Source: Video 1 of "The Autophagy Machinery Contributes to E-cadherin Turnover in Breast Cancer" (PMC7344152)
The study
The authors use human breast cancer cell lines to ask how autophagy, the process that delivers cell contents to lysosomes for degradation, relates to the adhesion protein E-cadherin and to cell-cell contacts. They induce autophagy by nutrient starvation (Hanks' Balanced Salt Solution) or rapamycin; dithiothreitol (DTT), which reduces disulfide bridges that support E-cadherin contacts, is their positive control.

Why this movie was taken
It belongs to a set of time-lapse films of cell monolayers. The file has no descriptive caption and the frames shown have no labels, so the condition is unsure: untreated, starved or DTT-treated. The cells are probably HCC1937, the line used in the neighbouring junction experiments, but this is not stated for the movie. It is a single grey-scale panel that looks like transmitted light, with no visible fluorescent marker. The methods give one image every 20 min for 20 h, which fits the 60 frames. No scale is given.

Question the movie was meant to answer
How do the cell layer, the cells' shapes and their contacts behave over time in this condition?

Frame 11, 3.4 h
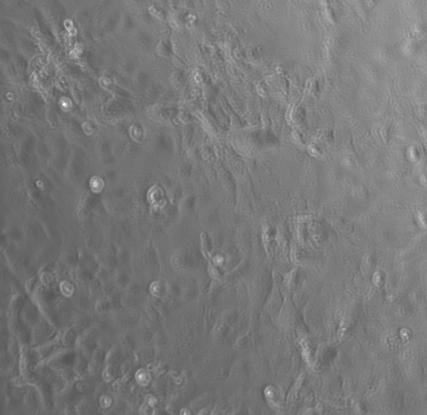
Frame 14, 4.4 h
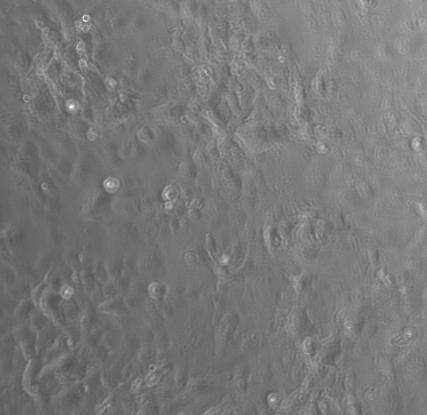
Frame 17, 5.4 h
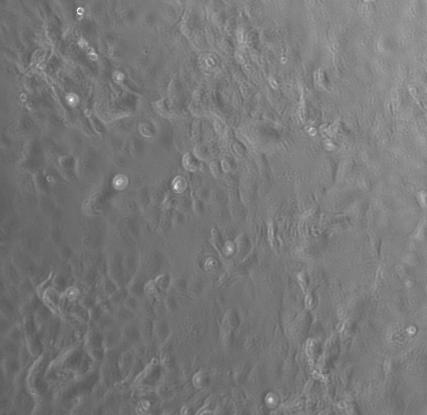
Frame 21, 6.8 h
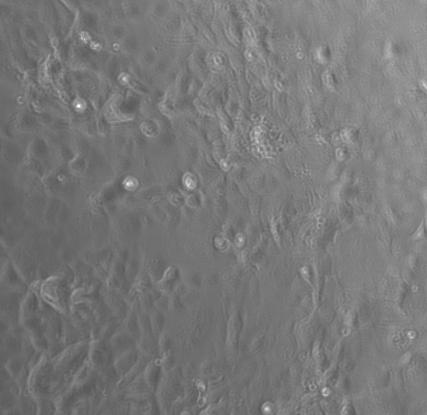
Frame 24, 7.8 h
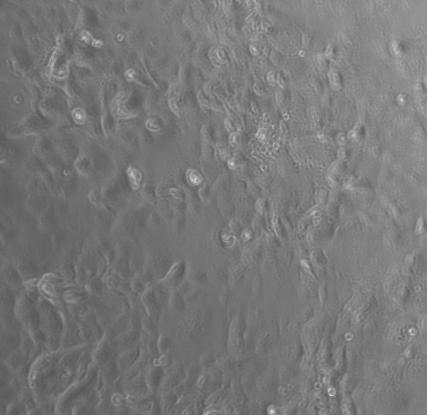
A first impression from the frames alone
A crescent cell keeps one sphere for about 14 h: possible cell-in-cell (entosis) rather than blebbing. Seen: from 3.4 h the cell shows an outer ring with a crescent inside. At 5.1 h and again at 8.5-12.5 h one bright body lies within or on that outline. At 14.2-17.3 h a thin crescent cups one discrete small sphere. At 17.6 h the sphere is smooth, bright and apparently clear of the crescent, and it dims by 18.0 h. The notes read this as recurring blebs, but blebs normally form and retract within minutes, so one body kept for hours fits poorly. Established knowledge: a host pushed into a crescent around a round inner cell is the typical look of entosis. Entosis depends on E-cadherin and actomyosin, is promoted by matrix detachment or glucose starvation, and the inner cell can be killed with help from autophagy proteins or can escape. Inference: this may be one cell engulfing another, with a late release. That would link directly to the study's E-cadherin and autophagy theme. A fragment lying on top of a cell would look similar in one focal plane.

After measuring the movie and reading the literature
A rounded cell's lobes, not one swallowed cell
In one rounded breast cancer cell, small round lobes come and go at changing positions and only the last stays visible for about four hours, so the film does not show one cell holding the same swallowed cell for 14 hours.

Neither blebbing nor engulfment can be proved in this film: it has one focal plane, no labels and 20 min sampling. All that follows concerns one cell.

The first reader thought that this cell kept one sphere from 3.4 to 18 h and suggested entosis. The object is real, but the 14 h continuity is not shown. In all 60 frames at full resolution, a sphere is already outside the cell before 3 h and merges at 3.1 h. A lobe appears at the bottom at 4.1-4.4 h; from 4.7 to 7.8 h no discrete sphere is seen. Lobes then appear at right, top left and top. By 13.9 h there is one round body, and at 14.2 h a sphere beside a crescent. An off-centre sphere scores positive in 0 of 22 frames from 3.1 to 10.2 h, although this test misses three frames with lobes visible by eye and is blind to a central sphere.

The last episode is genuinely persistent: 13 of 13 frames, about 4 h, with a control cell detected in 23 of 24. Sphere and crescent move together within 2.2 px for 9 of 12 steps, then separate; but the nearby layer moves almost the same way, so attachment is not shown. The sphere then dims.

Size argues against entosis. In 8 of 8 frames from 5.4 to 7.8 h the whole object covers 158-203 square pixels, no more than one isolated round cell (181-233); the late sphere covers 82-118. Against my reading, the late object including the crescent is larger than a round cell (up to 415 against 230-314 at a lower threshold), which spreading could explain. The early inner crescent may be partly shading: an isolated cell agrees in 12 of 14 frames, but a second neighbour in only 3 of 7.

The best account, about 60%, is a rounded, stressed or dying cell pushing out successive lobes, the last stalled or pinched off. A loose body beside a spread cell is the main rival, about 22%. Entosis is about 6%. In PMC5505699 a whole cell enters a recognisable host around mitosis; that is not seen here. In PMC6414319 blebs retract in tens of seconds, some apoptotic ones not by 6 min; our sampling cannot follow such cycles.

Long-lived small spheres appear in selected regions of 2 of 2 other films. The paper cites the films only for monolayer disruption; Figures 2 and 3 and Supplementary Figures 3, 4 and 7 show nothing of this. Video 1 stays confluent and is probably untreated (inference). The finding is ordinary; cause and any link to E-cadherin or autophagy are untested.

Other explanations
1. Loose fragment, apoptotic body or small round cell lying on or beside a spread cell at f43-55: about 0.22. For: smooth, radius steady at 5 px in 13 of 13 frames; moves like the whole local layer and drifts from the crescent in the last 3 of 12 steps. Against: it appears within one interval of a single round body at f42. It does not explain the earlier lobes.

2. Neighbour trying to take up a fragment: about 0.10. For: cup-shaped outline at f43-52. Against: the cup never closes in any frame seen. Inference.

3. True entosis with escape: about 0.06. For: sphere outside at f2-9, merged at f10, hidden at f15-24, out again from f25. Against: one-cell size at f17-24, small sphere, changing exit position, no complete inner cell with an outer cell around it.

4. Division with blebbing: about 0.02; too long and products unequal (established knowledge).

Optics: the late sphere is not noise (13 of 13 frames). The early inner crescent may be partly oblique shading, but evidence is mixed: isolated cell 12 of 14 left, second neighbour 3 of 7.

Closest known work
Nearest opened: PMC6414319, dynamic and apoptotic blebbing in human stem cells. Same: repeated lobes on rounded cells; some apoptotic blebs not retracted by 6 min. Differs: average retraction 22-64 s at video rate, against 20 min sampling and a 4 h sphere here; different cells. What is left as new: only a single unlabelled example of a long-lived sphere beside a cell, with no mechanism.

PMC5505699 (opened in passages): entosis in adherent Cdc42-depleted cells. There the inner cell enters its host during or shortly after mitosis in every event analysed, and most inner cells die. Same: time-lapse of adherent epithelial cells. Differs: a whole cell enters a recognisable host, not seen here.

PMC9402552 (opened but no passage matched; abstract): glucose deprivation promotes entosis in MCF7. Same: breast cancer cells. Differs: this film is probably untreated.

PMC10907354 (abstract only): crescent host nucleus and large entotic vacuole; neither can be identified here.

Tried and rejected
- Greedy disc tracking of earlier spheres (29% of f2-25 and 59% of f26-42 at >=0.7) drifted onto background from f15; not used for identity.
- The off-centre sphere test misses visible lobes at f26-27 and f30; used only with the crops.
- Co-motion of late sphere and crescent: close for 9 of 12 steps, but the local layer moves similarly, so it does not show attachment. My earlier statement that the sphere stays with the crescent throughout is withdrawn.
- The shading explanation is narrowed, because the second round neighbour agrees in only 3 of 7 frames.
- Segmentation at f43-55 is threshold-dependent: threshold 18 keeps only the sphere; threshold 14 keeps both at f43-47 and only the sphere from f48.
- A smooth-area gap measure failed in Video 3, where gaps are obvious; not relied on.
- Stage jitter of several pixels: positions judged relative to the cell.

